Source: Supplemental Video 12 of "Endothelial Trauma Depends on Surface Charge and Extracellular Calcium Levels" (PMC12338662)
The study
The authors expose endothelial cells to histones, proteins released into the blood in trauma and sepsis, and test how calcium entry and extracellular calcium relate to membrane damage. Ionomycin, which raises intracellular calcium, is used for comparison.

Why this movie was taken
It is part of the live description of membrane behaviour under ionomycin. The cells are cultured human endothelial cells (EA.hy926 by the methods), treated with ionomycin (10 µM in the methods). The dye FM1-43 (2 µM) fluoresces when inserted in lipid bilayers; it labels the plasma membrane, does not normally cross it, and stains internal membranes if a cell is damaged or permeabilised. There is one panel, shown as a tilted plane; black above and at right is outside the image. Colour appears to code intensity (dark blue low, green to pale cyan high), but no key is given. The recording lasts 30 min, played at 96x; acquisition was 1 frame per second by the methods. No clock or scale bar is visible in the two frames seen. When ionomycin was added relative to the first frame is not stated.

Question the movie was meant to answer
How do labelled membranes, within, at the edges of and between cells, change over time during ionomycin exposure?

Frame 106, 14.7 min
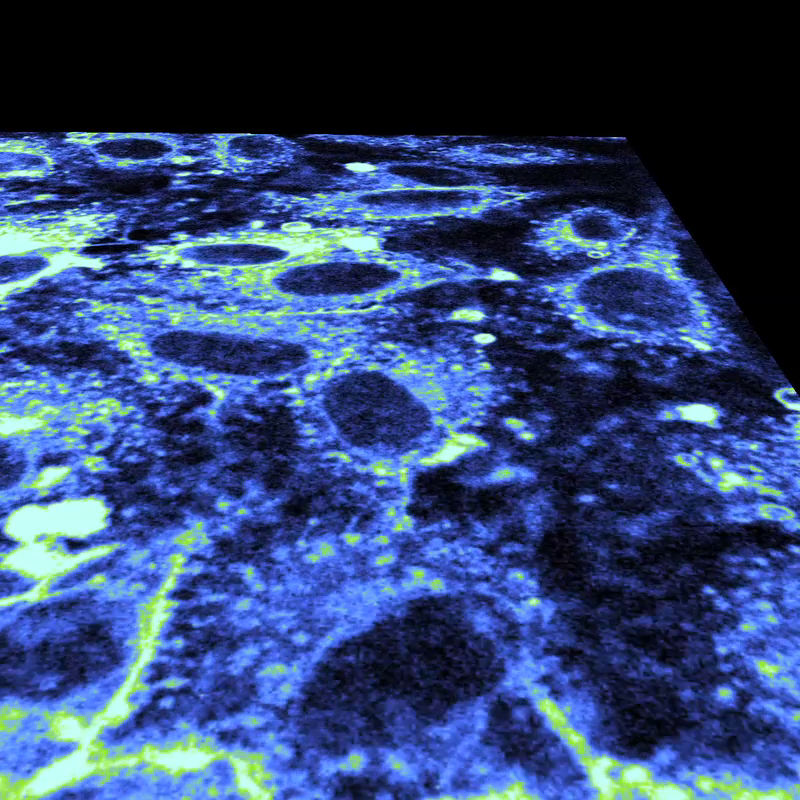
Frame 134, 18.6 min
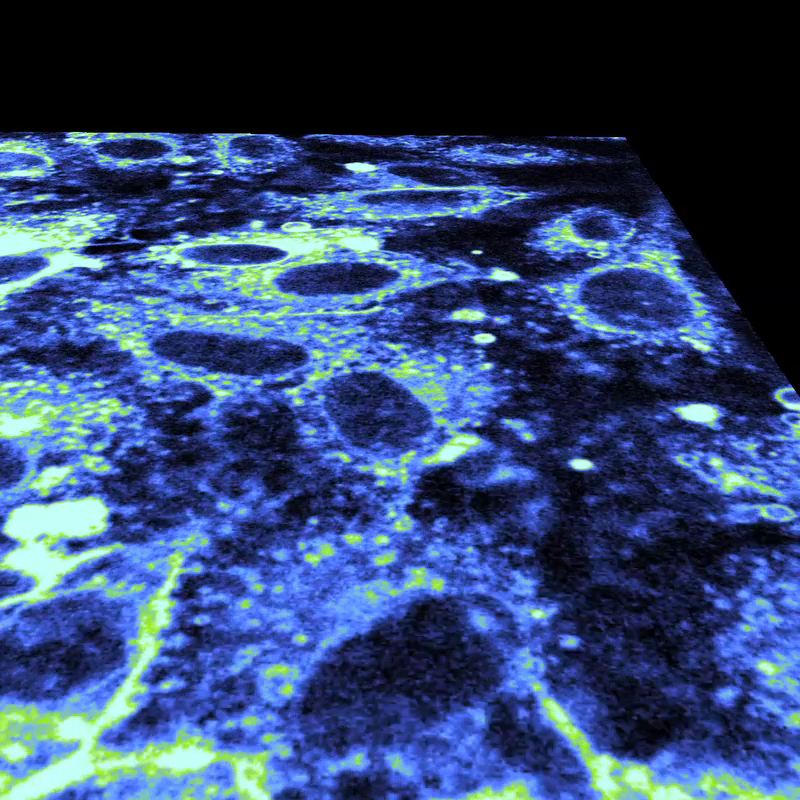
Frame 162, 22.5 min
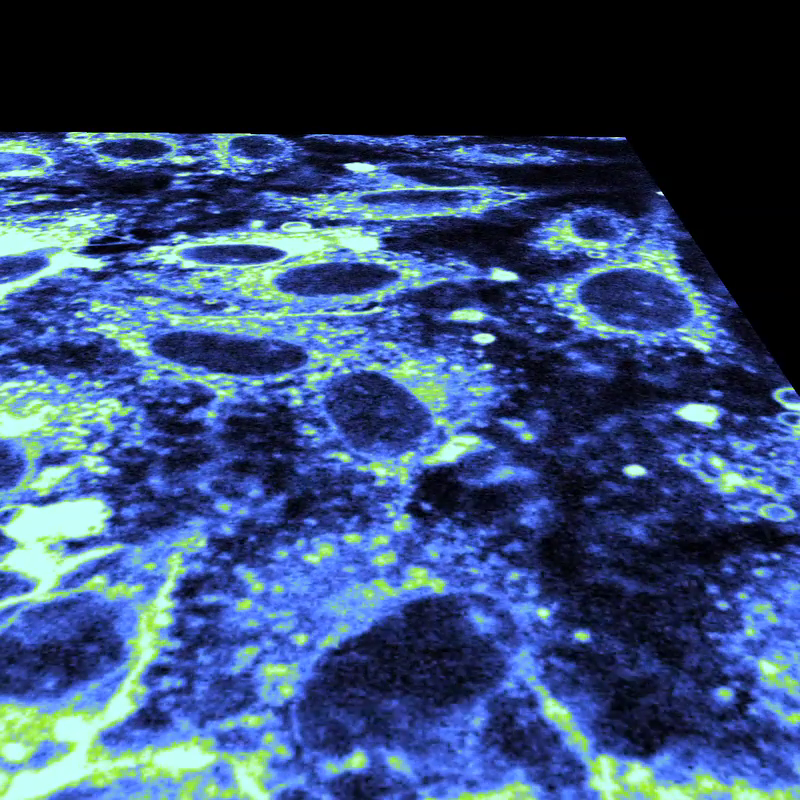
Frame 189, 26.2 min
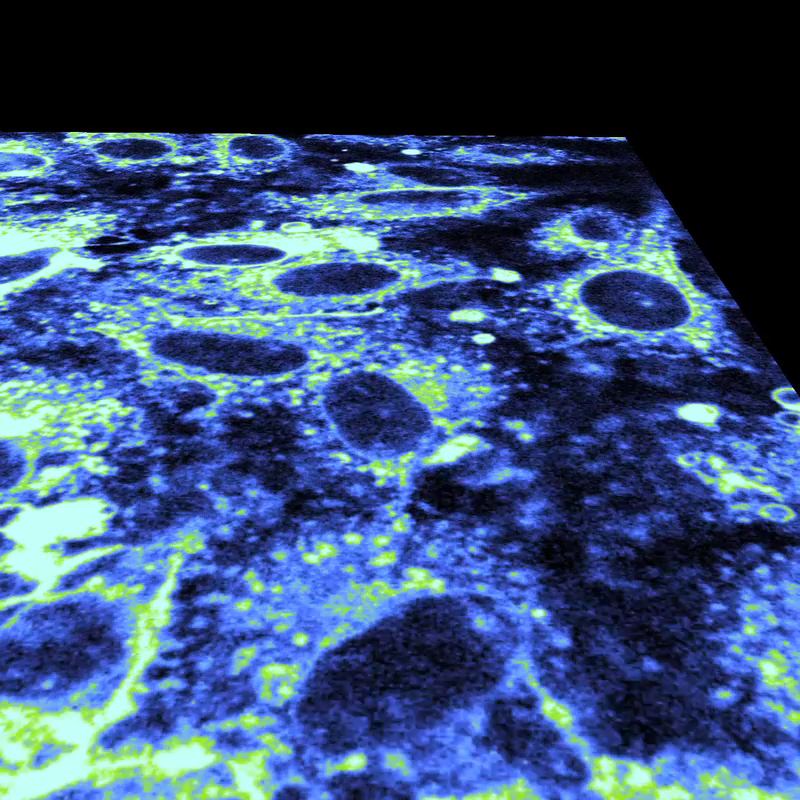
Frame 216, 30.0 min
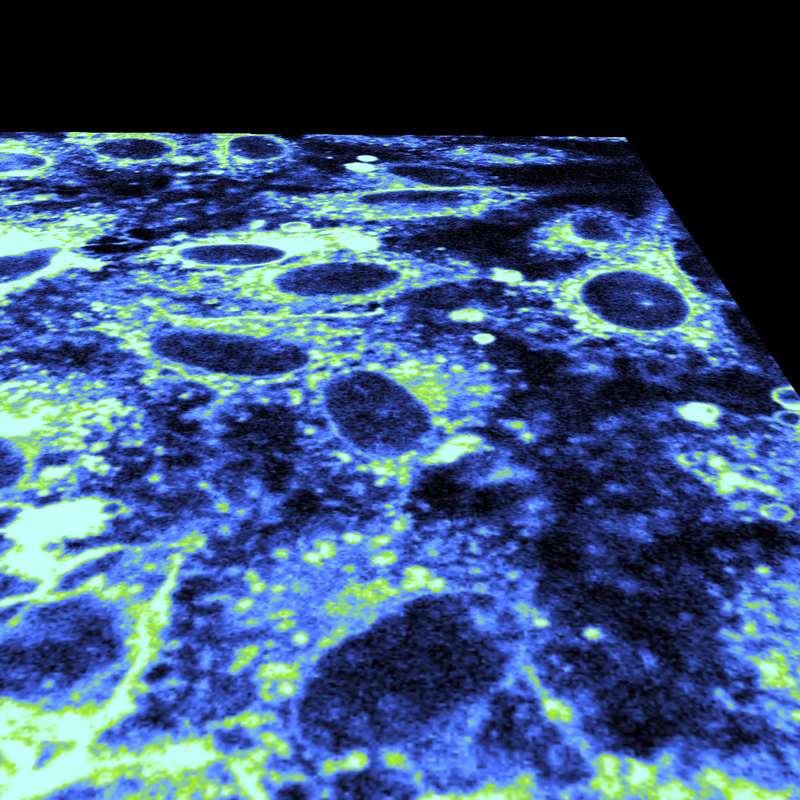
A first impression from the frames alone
Puncta fill in place and hardly move for about 17 minutes. Bright puncta stand out from about 12.8 min, many at sites already faintly stained, and then keep nearly the same pattern to the end. Endosomes and lysosomes in living cells usually show visible displacement over minutes. A frozen pattern suggests either that organelle transport has stalled, as sustained calcium can do to mitochondria through Miro in other cells, or that the dye is entering non-motile structures such as rounded mitochondria or ER whorls. Progressive dye loading into an immobile organelle set is not explained by the background.

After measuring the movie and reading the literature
Dye fills cell spots that stay put
In one calcium-flooded blood-vessel cell, spots near the nucleus brighten where they already sit and hardly move for about 17 minutes, but they were already just as still before they became bright, so the movie does not show that movement stopped.

What cannot be tested comes first. There is no vehicle movie, no organelle or viability marker, no known time of ionomycin addition, and only one distinct image per 13 s. So whether transport was arrested, and by what, is open. 

What is seen is clear. In the one foreground cell, 48 perinuclear sites brighten smoothly about fivefold in contrast, at places where a faint version of the pattern existed from the start (correlation 0.71). From frame 92 on, 84% of spots still have a spot within 4 px 5-8 min later, against 1% by chance. Simulated spots diffusing at 1e-4 um2/s would have lost half their pattern correlation. Drift, repeated images and codec freezing do not explain it. Spots at the cell's right edge are less still. 

The first reader's timing and cause do not follow. The start at 12.8 min is a colour threshold. More importantly, the same cell was already still in the first 12.8 min: persistence was 0.72, and late images degraded to similar noise give 0.69. Nothing stops during this movie in that cell. Across the field 6 of 6 boxed cells are fairly still late, but only 3 of 6 are clearly stiller than early, and tiles show no significant rise (17 of 31). 

Other movies give mixed support. Stillness grows with time in most tiles of ionomycin Videos 5 and 6 (22/27, 17/23) and histone Videos 7 and 10 (19/22, 23/24). One Video 6 region rises from 0.71 to 0.90. That it also occurs under histones speaks against an ionomycin-specific cause. I first linked it to dye filling; the tile data do not support that link, and Video 6 runs against it (rho -0.55), so I withdraw it. 

The best reading is that dye enters and partitions into internal structures already in place. They may be membranes that never move much, or organelles halted before or near the first frame. The movie does not separate these, and nothing identifies mitochondria, so Miro is a guess. 

The paper shows punctate internal stain and rising dye and favours endocytotic trafficking; it does not plot puncta motion in what I opened. In-place filling sits awkwardly with visible vesicle transport but does not exclude small carriers. The nearest known result is calcium-mediated actin reset, which halts labelled organelles on ionomycin for minutes; reduced lysosome movement after electrical permeabilisation is also known. What remains new is descriptive: a pattern in FM1-43-stained endothelial cells that fills in place and holds for about 17 min. A marked-organelle vehicle comparison at full frame rate would decide.

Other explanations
1. Structures that are always static (ER, Golgi, other perinuclear membrane) becoming visible: about equal with arrest before or near frame 1; index cell was still from the start (for); mitochondria and ER normally reshape over minutes (against, established knowledge); vehicle test absent. Low-dye histone regions turn over (0.35 and 0.23 at 5.1 min, 2 of 2) but may show other structures, such as surface membrane. 
2. Arrest by calcium, ATP loss or dying: compatible, not shown in the index cell; stillness rises with time under histones too, so it is not ionomycin-specific. 
3. Miro arrest of mitochondria: no evidence for or against, under 5%. 
4. Calcium-mediated actin reset: known to freeze organelles on ionomycin but reverses in minutes; under 10% as sole cause. 
5. Endocytic delivery (authors): no inward stream of puncta resolved; carriers below resolution or faster than 13 s not excluded. 
6. Artefact: drift, codec freeze and repeated frames rejected; saturation 1%. A clean nuclear region shows 4 peaks per image with 0.44 persistence, so there is some fixed background.

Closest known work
Nearest: PMC5140269 (passages opened), calcium-mediated actin reset: ionomycin or wounding transiently halts lysosomes, mitochondria and ER. Same: calcium rise, still organelles. Differs: labelled organelles with motion before and after, lasting minutes. PMC6316806 (opened): pulsed-field permeabilisation lowers lysosome displacement, not only through calcium influx. PMC11633230 (opened): calcium influx with ER and mitochondrial fragmentation and permeabilisation. PMC4755738 (opened): ionomycin raises mitochondrial fission. Left as new: only the description, in FM1-43-stained endothelial cells, of in-place filling of a pattern steady for about 17 min.

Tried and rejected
My first report claimed stillness accompanies dye filling. Tile analysis does not support this: no positive dye correlation reached significance, and Video 6 goes the other way; withdrawn. It also gave Video 7 dye-filled persistence (0.64) as a 7.7 min value; that window had 11 bins, so the lag was 5.8 min; 5.1 min values are now used throughout. Noise matching was effective only in the main movie and Video 10 (degraded late 0.63 versus low-dye 0.23, but these are different cells). In Videos 5, 6 and 7 no added noise step matched better than none; in Video 7 short-lag values stayed unequal (0.93 versus 0.82). Onset at 12.8 min rejected as display colour. Single-image tracking with an 8 px limit favours still objects, so unlinked persistence and synthetic movers were used. Whole-region correlation is inflated by outlines (nuclear region 0.87-0.90). First correlation run returned NaN and was redone.

